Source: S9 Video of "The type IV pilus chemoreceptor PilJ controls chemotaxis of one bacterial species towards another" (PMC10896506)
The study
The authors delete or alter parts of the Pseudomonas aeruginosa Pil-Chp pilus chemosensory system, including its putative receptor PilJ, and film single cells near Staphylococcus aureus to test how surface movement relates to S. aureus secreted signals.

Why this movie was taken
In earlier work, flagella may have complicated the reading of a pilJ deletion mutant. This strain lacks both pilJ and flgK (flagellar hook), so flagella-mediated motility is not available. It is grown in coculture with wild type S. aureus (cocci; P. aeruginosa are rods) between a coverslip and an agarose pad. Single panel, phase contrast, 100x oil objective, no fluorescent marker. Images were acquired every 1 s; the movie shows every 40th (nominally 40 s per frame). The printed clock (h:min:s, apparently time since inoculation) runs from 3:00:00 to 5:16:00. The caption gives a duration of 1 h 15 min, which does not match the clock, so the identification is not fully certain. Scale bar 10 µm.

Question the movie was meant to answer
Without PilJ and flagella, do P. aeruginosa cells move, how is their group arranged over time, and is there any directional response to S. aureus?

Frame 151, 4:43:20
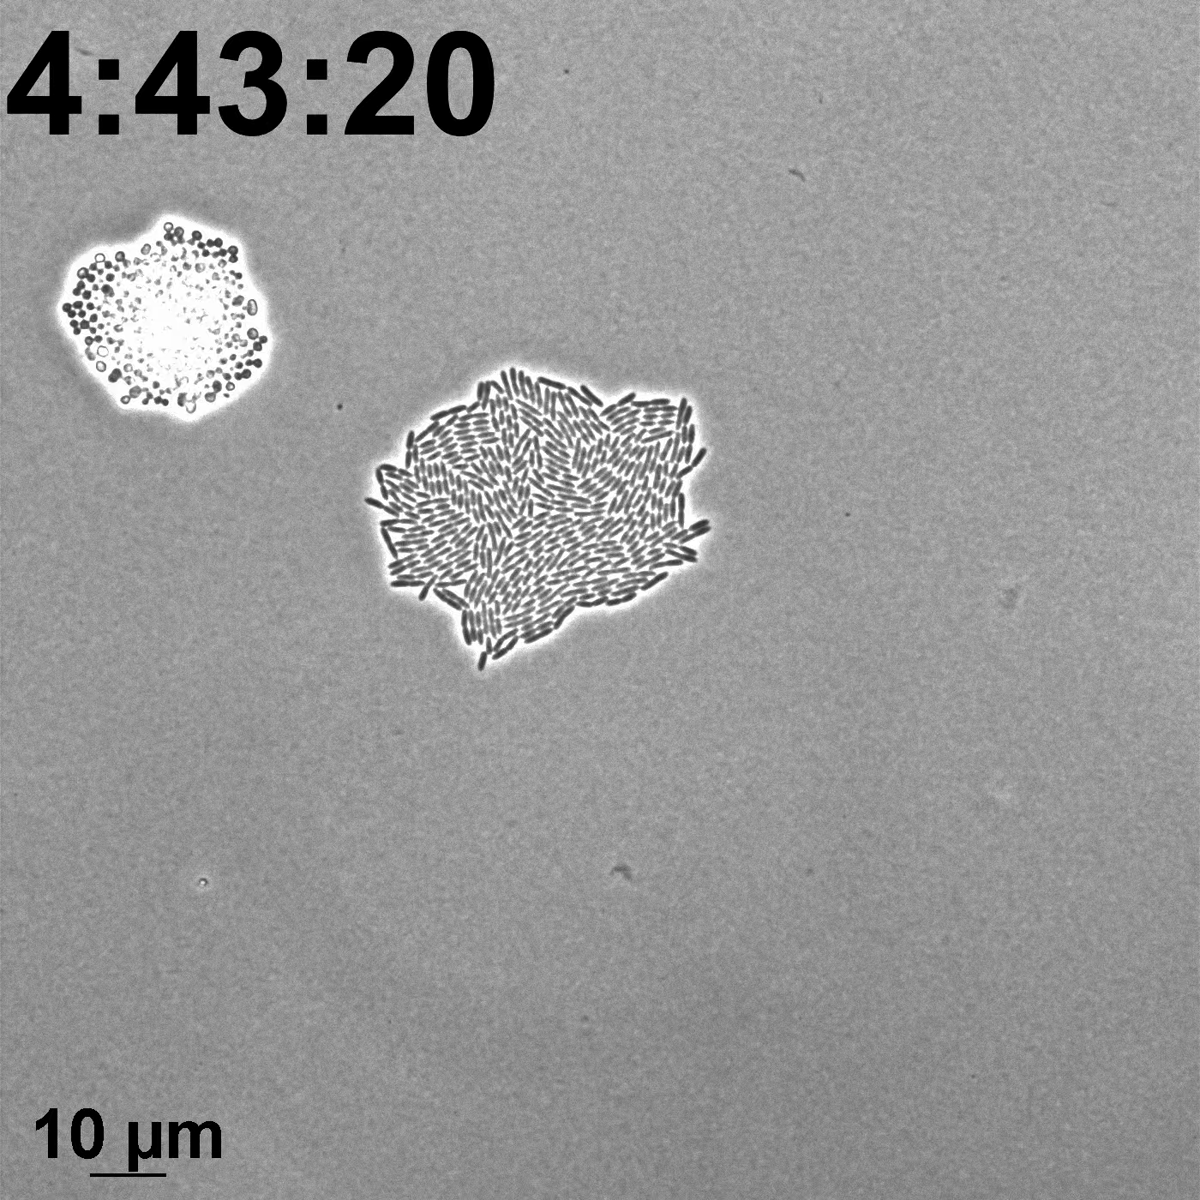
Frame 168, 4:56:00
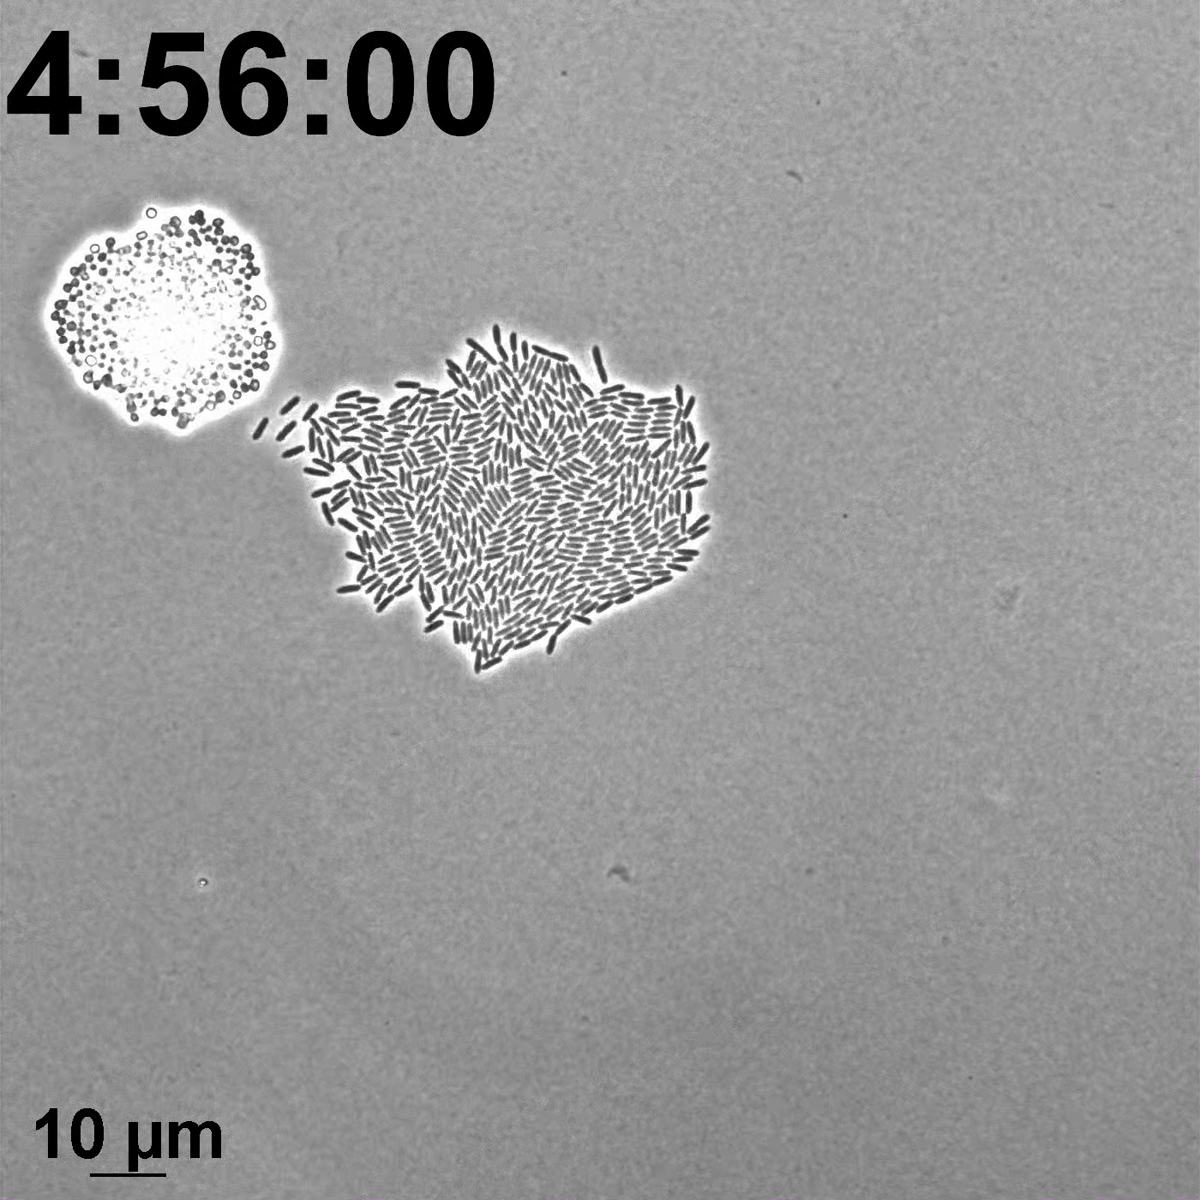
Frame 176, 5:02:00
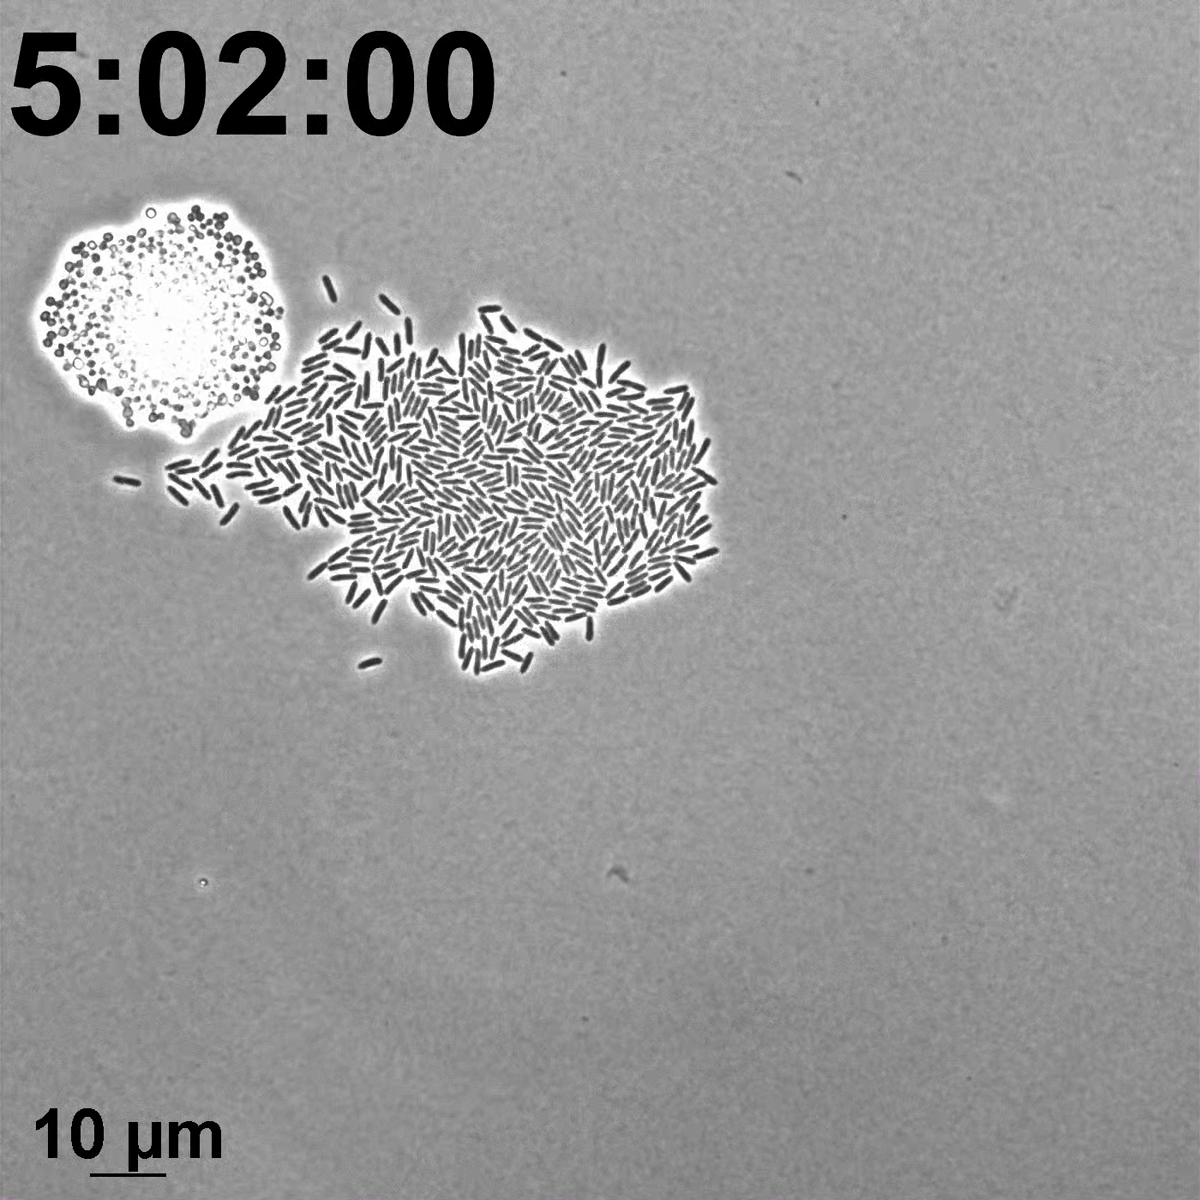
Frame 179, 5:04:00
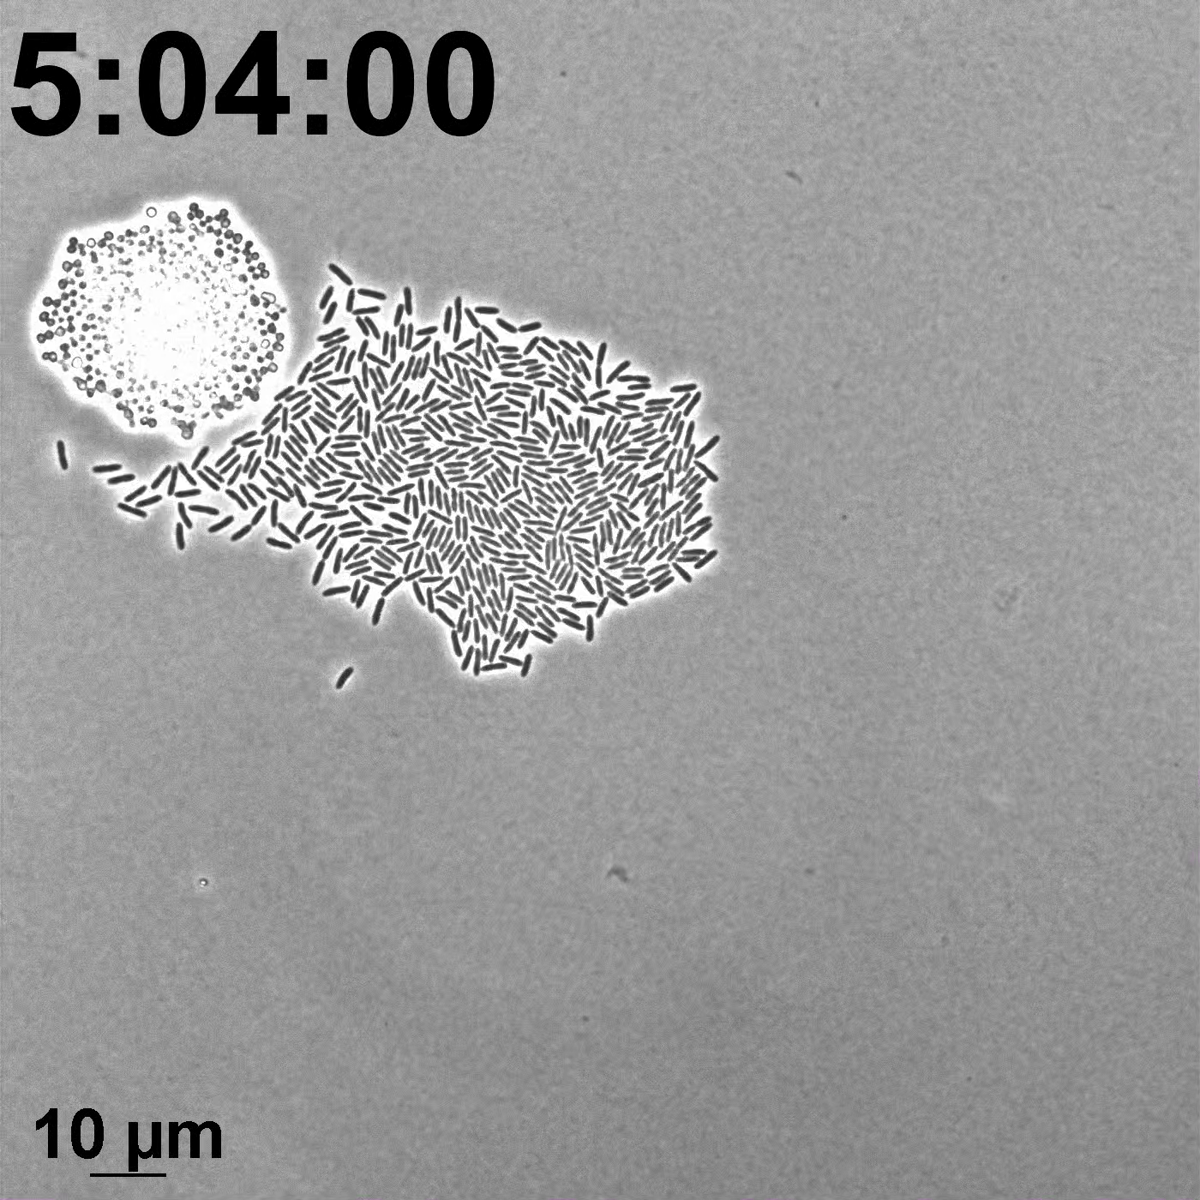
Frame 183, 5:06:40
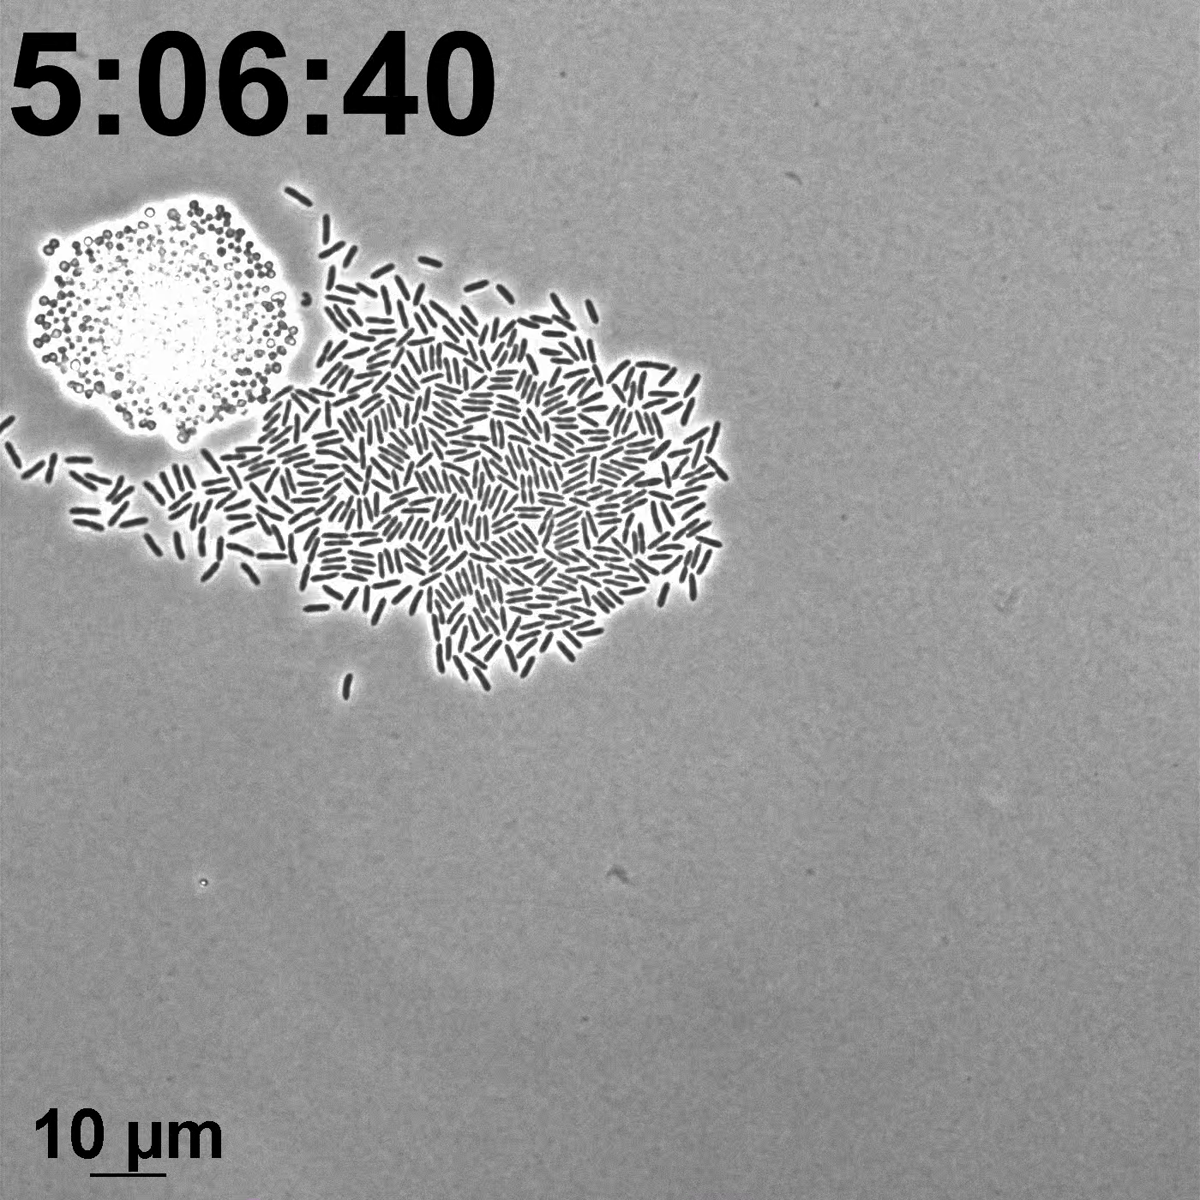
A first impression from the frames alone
A loosening front starts beside the cocci and crosses the compact group in about 15 to 20 minutes. Seen: for about 100 minutes rods keep their neighbours and the edge creeps outward. Neighbour exchange then becomes fast, first at the front nearest the cocci (about 4:45 to 4:49) and at the far flank only by about 5:01 to 5:05. The facing edge surges and rods separate by 4:56. Known: growth alone packs cells and does not open spaces between them. Inference: something reaching the nearest rods first lowers their adhesion to each other or to the surface. Candidates are S. aureus surfactant (such as phenol-soluble modulins), a liquid film under pad lifted by the thick cluster, a contact-range signal, or residual pilus activity switched on locally. Local loosening would produce a bias toward S. aureus without chemotaxis, which bears directly on the movie's question.

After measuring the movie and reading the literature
Immobile bacteria come apart from one side first
In the one filmed group, packed Pseudomonas lacking flagella and the pilus receptor PilJ loosened first on the side near a Staphylococcus cluster and last on the far side some 13 to 25 minutes later, but a single group cannot show that Staphylococcus caused it.

What is missing comes first. Only one group of this strain was filmed, and no movie shows it without Staphylococcus aureus. Cause therefore cannot be tested here.

What is seen is clear. For more than 90 minutes the rods only grow and keep their neighbours: at most 6% of the group is rearranging in any sampled frame up to 141. Then packing gives way. Rods nearest the cocci begin changing neighbours at about 4:46 and the far side at about 5:00, with the last parts near 5:06. Onset follows distance from the cocci (rho 0.77-0.81), also among rim blocks alone and at other thresholds. An acquisition break falls near the start, but ignoring all onsets before frame 154 leaves the order intact (rho 0.71-0.80). Loosening begins with a gap of about 18-20 um, so contact did not trigger it. By frame 176 the edge has advanced 8-11 um on the side of the cocci and 1-2 um over most of the rest.

The first reader's observation holds; the explanation is only partly supported. The authors report that this strain cannot stay clustered at later times, and their 2019 paper says that cells without pilin and flagella fail to stay in rafts with or without S. aureus. Loosening itself is therefore probably intrinsic.

Whether S. aureus chose the side is open. The axis lies 14-29 degrees from the line to the cocci, which an unrelated front would match about 8-16% of the time, and the feature was picked after looking. A comparison also came out against it: in S11 the rearranging side pointed away from the cocci, in S7 toward them, and in S5, without cocci, there was no direction. These are other strains that stayed compact, so they show only that one-sidedness is not rare.

How the rods move is open too. The leading rod travelled about 18 um in 240 s past the cocci, at first roughly along its long axis and then turning. A freed rod away from the cocci wandered about 4 um in a longer time. A liquid film, surfactant or residual pilus activity could each explain this at 40 s per frame. Passive sliding on S. aureus surfactant is known on plates.

What is left as new is the order and rate of loosening in one group. If it repeats, 'fully nonresponsive' would be too strong. The deciding test is the same strain alone at matched size, and several groups with cocci on different sides, with and without phenol-soluble modulins, using this onset map.

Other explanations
(1) Front began at a random weak place that happened to face the cocci: not excluded; S11's away-pointing gradient supports it; 0.35.
(2) Pad tilt, drying or wetting gradient: would give a plane-like front. Cocci away from the rods did not rearrange, but they are cohesive, so this says little; 0.15.
(3) Size, age or self-made surfactant threshold as the only cause: predicts everywhere or centre first. Depth does have an effect (-0.34), which counts for it; the facing rim leading counts against. S5 grows larger by block count and stays compact, but has pili and flagella; 0.15.
(4) Residual pilus activity near S. aureus: the leading rod's steady 18 um path, partly along its axis, counts for it; large turns and the authors' 'nonmotile' count against. Delta-pilJ without flgK deletion spreads about 4 mm on plates against 11 mm for wild type, with no bias to S. aureus supernatant (Fig 3); 40-s frames cannot decide; 0.15.
(5) Contact trigger: contradicted in this group, as onset precedes contact by about 10 min.
(6) Growth alone: unlikely; S5, S7, S11 grow with mostly low exchange, though S11 reached 26% and S5 31% of blocks late.
(7) Measurement artefact: unlikely after the drift, break, threshold and rim tests. Rivals overlap.

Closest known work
PMC6910820 (opened), nearest: pilA flgK cells cannot remain in a raft-like group with or without S. aureus; same loosening; different pilus mutation, no side, order or speed in the passages read. PMC10896506 (opened): the same movie, late loss of clustering, no spatial order. PMC10802355 (opened): S. aureus surfactants let appendage-free P. aeruginosa slide passively, and it cites earlier sliding of pilus-flagellum mutants; bulk plates, no front within a group. PMC11389416 (opened): wild type breaks into single cells near S. aureus at about 5 h; amotile pilA grows alongside. PMC8426923 (opened, passages): no match. PMC10540625 and PMC9603562 (not opened, abstracts only): surfactant effects. Left as new: only the one-sided order and its rate, in one group.

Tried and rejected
The earlier draft's tip speed (16 um in 160 s, by eye) was too high: hand-linked positions give about 13 um in 160 s, frames 176-180. The first automatic tip tracker locked onto the colony edge and was discarded. The earlier wording that rods turn rather than crawl was too strong. The 120-degree sector advance was discarded as mask contamination. Cocci rearrangement is uninformative: the facing side rises from about frame 172, when rods entered the sampled area. S1 and S2 maps contain edge and scale-bar blocks, and S2 cocci-edge blocks. The S11 and S7 gradients measure rearrangement in still-compact groups, the S11 region omits the colony's top rim and S7 is touching cocci late, so they are rough comparisons.

